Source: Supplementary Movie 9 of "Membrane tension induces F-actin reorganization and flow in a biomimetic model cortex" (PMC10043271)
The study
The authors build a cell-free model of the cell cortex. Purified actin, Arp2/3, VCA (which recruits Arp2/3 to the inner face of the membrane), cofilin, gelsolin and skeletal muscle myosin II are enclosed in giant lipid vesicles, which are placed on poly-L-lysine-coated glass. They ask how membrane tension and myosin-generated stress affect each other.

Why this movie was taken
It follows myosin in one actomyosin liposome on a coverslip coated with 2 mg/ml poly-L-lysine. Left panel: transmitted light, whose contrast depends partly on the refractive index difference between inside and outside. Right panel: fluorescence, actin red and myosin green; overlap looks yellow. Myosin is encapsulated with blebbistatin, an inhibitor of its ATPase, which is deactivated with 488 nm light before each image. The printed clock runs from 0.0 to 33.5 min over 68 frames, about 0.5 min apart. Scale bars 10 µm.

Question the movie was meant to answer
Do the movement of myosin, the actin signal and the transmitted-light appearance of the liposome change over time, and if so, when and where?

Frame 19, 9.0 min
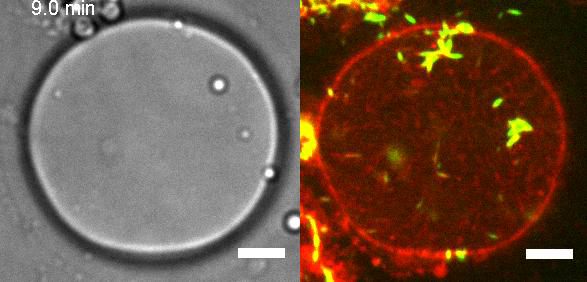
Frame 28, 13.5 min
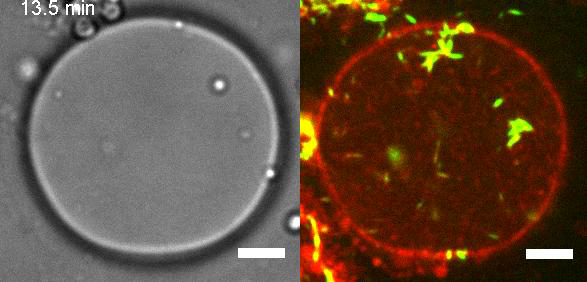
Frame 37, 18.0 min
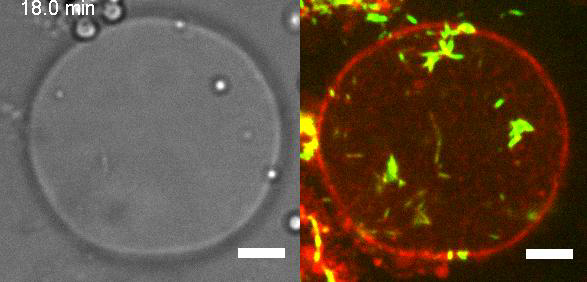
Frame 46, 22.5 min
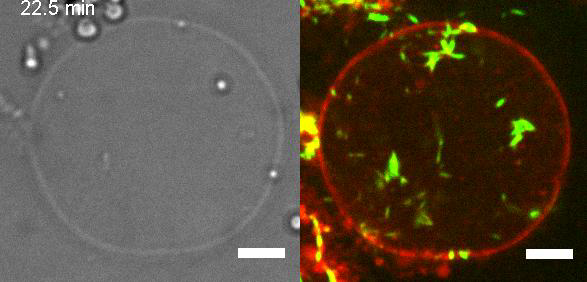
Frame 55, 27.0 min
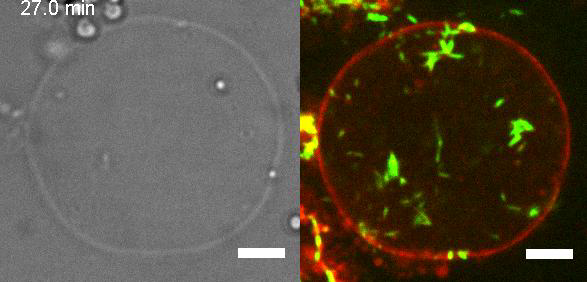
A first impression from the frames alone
Abrupt permeabilisation coincides with one brief myosin shift that ends long before the solute exchange does. Seen: after 16 quiet minutes the transmitted-light contrast begins to fall around the whole membrane. In the same half minute one myosin patch shifts by about 3 µm toward the cortex and sharpens. The shift is nearly complete by 17.0 min, while the contrast keeps falling until about 20 min. The two large aggregates do not move. Inference: steady drag from outflow or dilution should keep moving the patch while solutes exchange. A single early step fits better with release of stored elastic stress, breakage of one attachment, or a short pressure-driven jet at pore opening. The step could be the local failure that opened the pore or the recoil from it, and the frame interval cannot order them.

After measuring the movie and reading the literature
Myosin sinks into focus as vesicle leaks
When one artificial cell's membrane suddenly became leaky, a myosin clump seemed to jump, but it also came into focus and brightened together with its neighbours on one side, which suggests that raised material settled toward the floor rather than only sliding or recoiling.

What could not be tested comes first. There is one vesicle and one event, with no z-stack, no inhibited-myosin control and half-minute frames. Nothing here can order leakage and motion, or prove where the moving material came from.

The first reader's observation holds. Edge contrast falls from about 124 to 24 between frames 33 and 41. A myosin patch starts to shift in the same interval and finishes by 17.0 min, when contrast is 44% lost.

The event is not simply one patch moving sideways. The patch at least doubles in summed fluorescence, and in transmitted light it changes from a defocused ring to a thin rod. Nine long myosin tracks begin in frames 34-38, 7 of 9 in the lower left; setting aside the patch and a probable sharpening neighbour, about five are separate. Lower-left actin rises while the rest falls. Image change over those frames is large in that quadrant and not in the other three. Two of four sharp filaments in or beside the zone keep their positions; the other two are altered or hidden by new signal.

The simplest reading is that raised material sank into the focal plane, probably upper cortex settling as the vesicle leaked. Movie 8 shows a faster relative of this, followed by wide pore opening, and Movie 2 shows flattening. None of five movies opened repeats the slow form, and four could not test it.

A settling layer stops on contact, so the early stop does not call for stored-stress release. A jet or broken attachment could still have started it, since both channels show about 3 µm of sideways motion.

Several measurements go against a pure settling reading. Two of nine new tracks lie in the top cluster. Lower-left steps stay higher afterwards (median 0.132 against 0.043 µm). Outside, mean squared displacement grows from 0.08 to 0.15 and later 0.45 µm², and some right-side objects move or change late. These leave room for real motor activity, or for noise from dim objects.

The paper already plots the coincidence for this vesicle and calls it motor activation, using 2D tracking. It describes flattening elsewhere. What remains is the local refocusing in one vesicle. I could not reproduce the authors' curve, so whether settling contributes to it is open. Slow contrast loss without collapse is known in charged vesicles. A z-stack through such an event, with myosin kept inhibited as control, would decide.

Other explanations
1. Landing of a raised basal patch or collapse of a blister (about 15%). For: the paper says blisters vanish just before rupture, and the ring in transmitted light could be read as one. Against: sharp filaments were present beforehand within or beside the zone, and 2 of 4 did not move.
2. Lumenal or hanging aggregate carried down by a short outflow jet (about 12%). For: sideways component, brief, same half minute as leakage. Against: about 5 further objects arrive and an actin gain occurs with it.
3. Elastic recoil or breakage of an attachment, the reader's reading (about 6% as main cause; it could have triggered the descent). Against: focus and fluorescence change, and the usable neighbours do not recoil. Not excluded as trigger.
4. Myosin motor activation, the authors' heading (about 7% for this step; a wider rise in motion is not excluded). For: lower-left median step stays 3 times higher afterwards; outside it the median goes 0.017, 0.026, 0.027 µm and mean squared displacement 0.08 to 0.15 µm² over frames 33-41 and 0.45 by frame 67; one right-side filament moves 1.8 µm late; lower-right change rises from about 0.03 to 0.14 by frame 61. Against: the step itself is a focus change and ends within 1.5 min.
5. Local actin polymerisation from ATP entry, as the paper proposes for spots: could explain the actin gain but not the refocusing or the myosin brightening (about 3% for the whole event).
6. Stage drift or global refocus (under 2%): controls in checks.

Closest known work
Nearest: PMC10043271 (source, opened in passages). Same: this movie, coincidence plotted, flattening shown in other vesicles and permeabilisation with flattening in a bare one. Left as new: in this one vesicle the step is local to one quadrant and includes refocusing, and it ends before contrast loss does.
PMC8188222 (opened in passages): charged giant vesicles surviving electric pulses lose sugar contrast in 1-2 min through long-lived submicroscopic pores. Same: slow loss without collapse. Differs: no adhesion, cortex or settling.
PMC11236970 (opened in passages): light-activated myosin in branched-actin liposomes gives little shape change; no permeabilisation event in the passages read.
PMC12550850 (abstract only): deflated adhered vesicles become flattened discs; no actin or pore.

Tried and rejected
Stage drift and global refocus: rejected, although drift of several pixels dominates uncorrected tracks.
Centroid tracking of the lower-left filaments failed or jumped for some, with new signal overlapping (one lost, one jump of 1.77 µm), so template matching replaced it; 2 of 4 are usable.
Recomputing the authors' curve: 20 long tracks give 0.07 to 0.13 µm² over frames 33-41 after drift correction, weaker than their plotted step; only 3 of 20 lie in the lower left and 17 of 20 outside give 0.08 to 0.15. This neither reproduces nor refutes their curve, and does not show that landing made it.
Contact-edge radius by sector: about 0.1 µm or less over the event, no clear jump.
My first version called the new tracks seven other objects; that count included the patch itself and is corrected here.

